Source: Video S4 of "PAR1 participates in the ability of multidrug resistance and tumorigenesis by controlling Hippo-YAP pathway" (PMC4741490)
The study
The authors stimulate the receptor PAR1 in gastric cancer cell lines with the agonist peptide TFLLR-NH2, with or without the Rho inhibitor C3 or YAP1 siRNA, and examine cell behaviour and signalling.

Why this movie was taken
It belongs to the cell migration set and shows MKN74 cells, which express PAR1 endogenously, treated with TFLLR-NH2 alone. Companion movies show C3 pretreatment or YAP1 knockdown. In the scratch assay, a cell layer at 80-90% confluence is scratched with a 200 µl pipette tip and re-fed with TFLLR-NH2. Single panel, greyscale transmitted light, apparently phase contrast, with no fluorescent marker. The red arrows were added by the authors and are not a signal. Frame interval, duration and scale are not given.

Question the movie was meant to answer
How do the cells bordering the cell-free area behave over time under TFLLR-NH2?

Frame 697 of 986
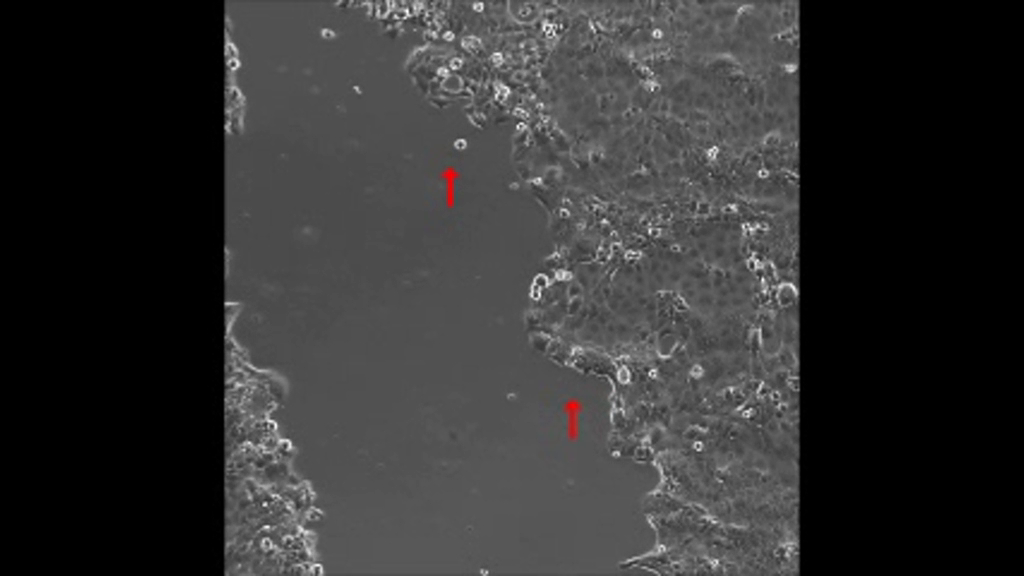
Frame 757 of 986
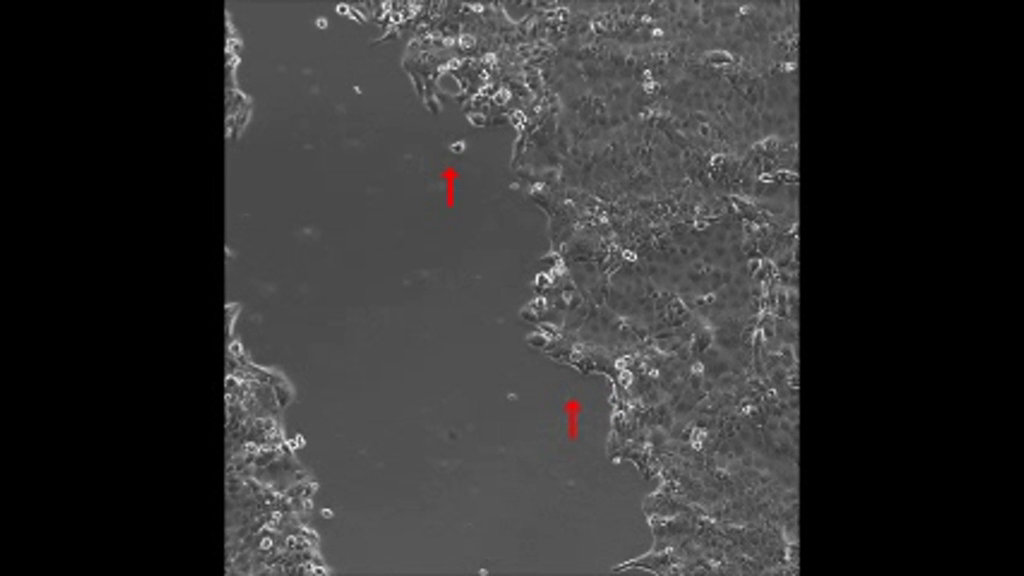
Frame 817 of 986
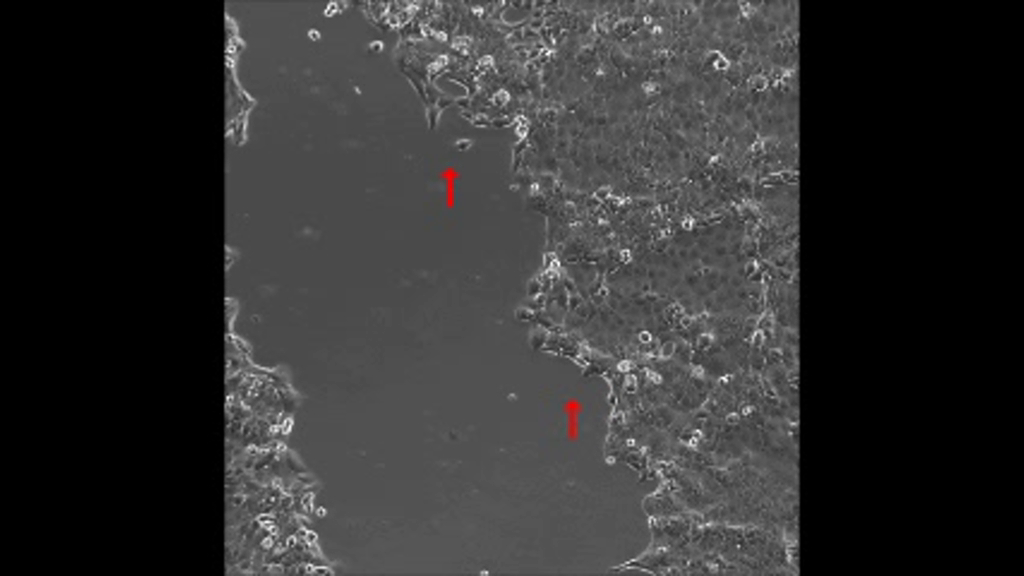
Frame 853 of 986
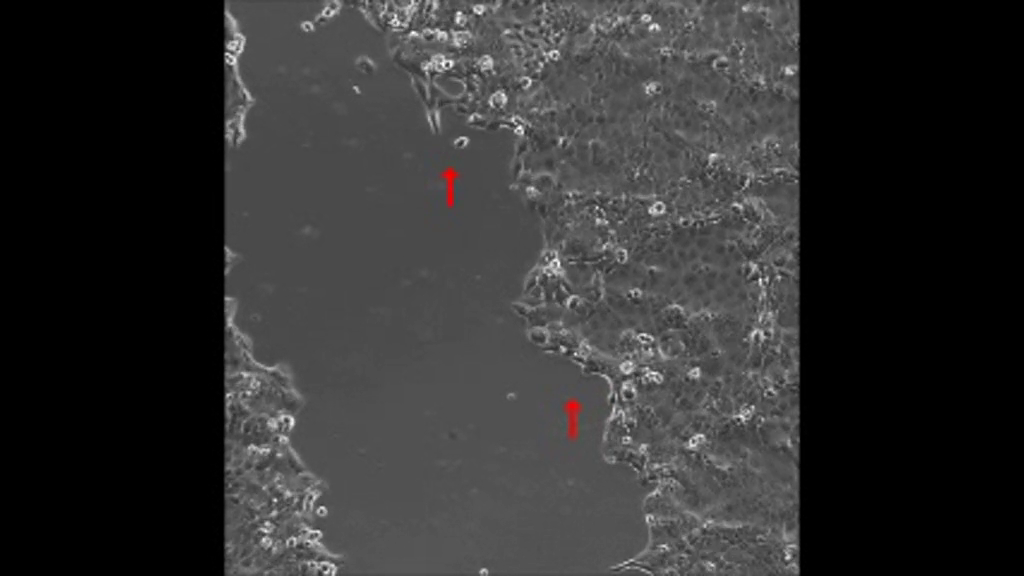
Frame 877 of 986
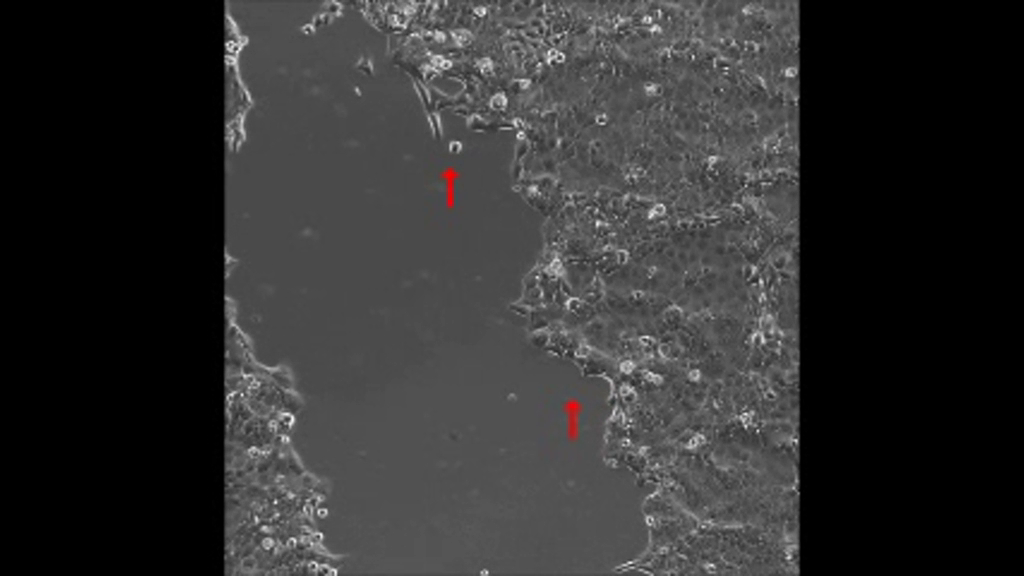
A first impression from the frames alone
A ring swelling repeatedly rises and subsides at nearly the same site. Seen: a smooth ring forms at about 645-701, fades by 757, is present again by 813-817, becomes broad and faint at 853, and a smaller ring remains at nearly the same place from 869 to about 953. Established knowledge: epithelia can form fluid-filled domes by pumping fluid basally beneath a sealed layer. Inference: return to one site suggests a local weakness in adhesion or a local leak and reseal cycle. If these are domes, this cancer line keeps barrier function and transport polarity while its border is locally losing cohesion. Separate swollen or dying cells at the same site remain possible.

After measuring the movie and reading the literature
The repeated ring looks like a small hole
At one place in this cancer-cell sheet, a ring about two cells in area forms, shrinks, almost vanishes and returns, and it looks more like a small hole between cells than a fluid-filled blister.

The first reader saw a ring inside the MKN74 sheet that rises and subsides at one place, and suggested a fluid-filled dome that leaks and reseals. The test that would settle this, height or dye imaging, does not exist for this movie. What can be measured favours a small hole, at about 65%.

The 986 frames hold only 66 distinct images. Debris stays within about 2 px, so drift is not the cause. At f611 a chink appears between cells. By f625-671 it is an angular space with dark neighbours pushing in, and by f685-715 a smooth oval about two cell territories in area. It shrinks, is almost lost at f761, and is back at f775-821. From f851 to f955 a small ring sits inside a broader faint one, and a clear oval is seen at f971.

The interior was compared with the bare scratch, using the same search at the site and at random places. It matches in 0 of 8 images before f655, 7 of 7 at f655-745, not at f761, 3 of 3 at f775-805, 0 of 10 at f821-955, and again at f971. This order agrees with the shapes seen by eye. Yet 17% of random sheet windows also match, so a single match proves nothing. One near-closure and one return are therefore well seen; a repeated cycle is not.

A gap at the upper arrow, watched while it is enclosed from the wound, has the same flat floor and bright rim. In S6 a large gap in the sheet rounds up as it shrinks. No cells are seen stretched over the ring, and its early outline is indented, so a pressurised multicellular dome is unlikely (about 8%). Barrier function and transport polarity cannot be inferred. A vacuole or small lumen remains possible (about 22%), and the later nested rings, which do not reach bare level, fit it better than a hole.

The passages of the source paper found by search, Figures 2 and 6, and the supplement do not report it. Small epithelial gaps that form and close are known (PMC4510701), and spontaneous holes have been modelled (PMC13469578). What is left is one return at one site in one movie. The two comparable movies, S5 and S6, gave no clear repeat, the MKN45 movies are not comparable, and there is no agonist-free movie, so no cause and no link to PAR1 can be claimed.

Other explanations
1. One vacuolated or swollen cell, or a small lumen between cells: about 22%. For: also flat, round and bright-rimmed; the nested rings at f851-955, whose interior is not at bare level (0 of 10), fit this better than a hole. Against: it starts as a chink between cells and its wall is indented at f625-671. Transmitted light cannot exclude it.

2. Multicellular fluid-filled dome (first reader): about 8%. For: smooth ring returning to one site. Against: area at most about two cell territories for the well-traced ring, no cells seen across the interior, angular indented early outline, interior near bare level. Not excluded without height imaging. The AFM dome study used 95 um circles, but this movie has no scale.

3. Artefact of drift, focus or compression: about 5%. Against: debris is still to about 2 px and the ring is seen in many distinct images. For: f761 and f971 are single images.

A mixed case, hole early and another object from f821 on, is compatible with the best explanation and is about as likely as a single hole throughout.

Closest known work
Nearest: PMC4510701 (opened, passages), gap closure in MDCK epithelia. Same: gaps occur naturally, for instance after apoptotic extrusion, and small ones close with smooth round edges. Differs: made gaps, MDCK; no reopening at one site in the passages read. Left as new: one reopening at one site in a gastric cancer sheet, an anecdote.

PMC13469578 (opened, passages): model of spontaneous hole formation in monolayers, citing MDCK on soft gels. Same: hole appears inside a sheet and may close or persist. Differs: simulation; holes do not nucleate at high friction.

PMC10690596 (opened, passages): AFM of epithelial domes; bears only on the less likely dome reading.

Searches on MKN74 domes or lumens, inflation cycles and PAR1 gaps gave no matching title or opening.

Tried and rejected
Bare-level interior as proof of a hole: weakened by its own null, since 17% of random sheet windows pass. Contour area as a cycle trace: jumps between nested rings, so no period is claimed. Automatic flat-patch scan: first run gave no output; the repaired one finds this site and the upper gap but misses small states, and its S5 and S6 counts (168 and 5) were not used because the S5 hit viewed was open area between masses and the bare area there is noisy. Last frames of S5 and S6 are black and were replaced. A ring at the right border near f701 is a separate object.

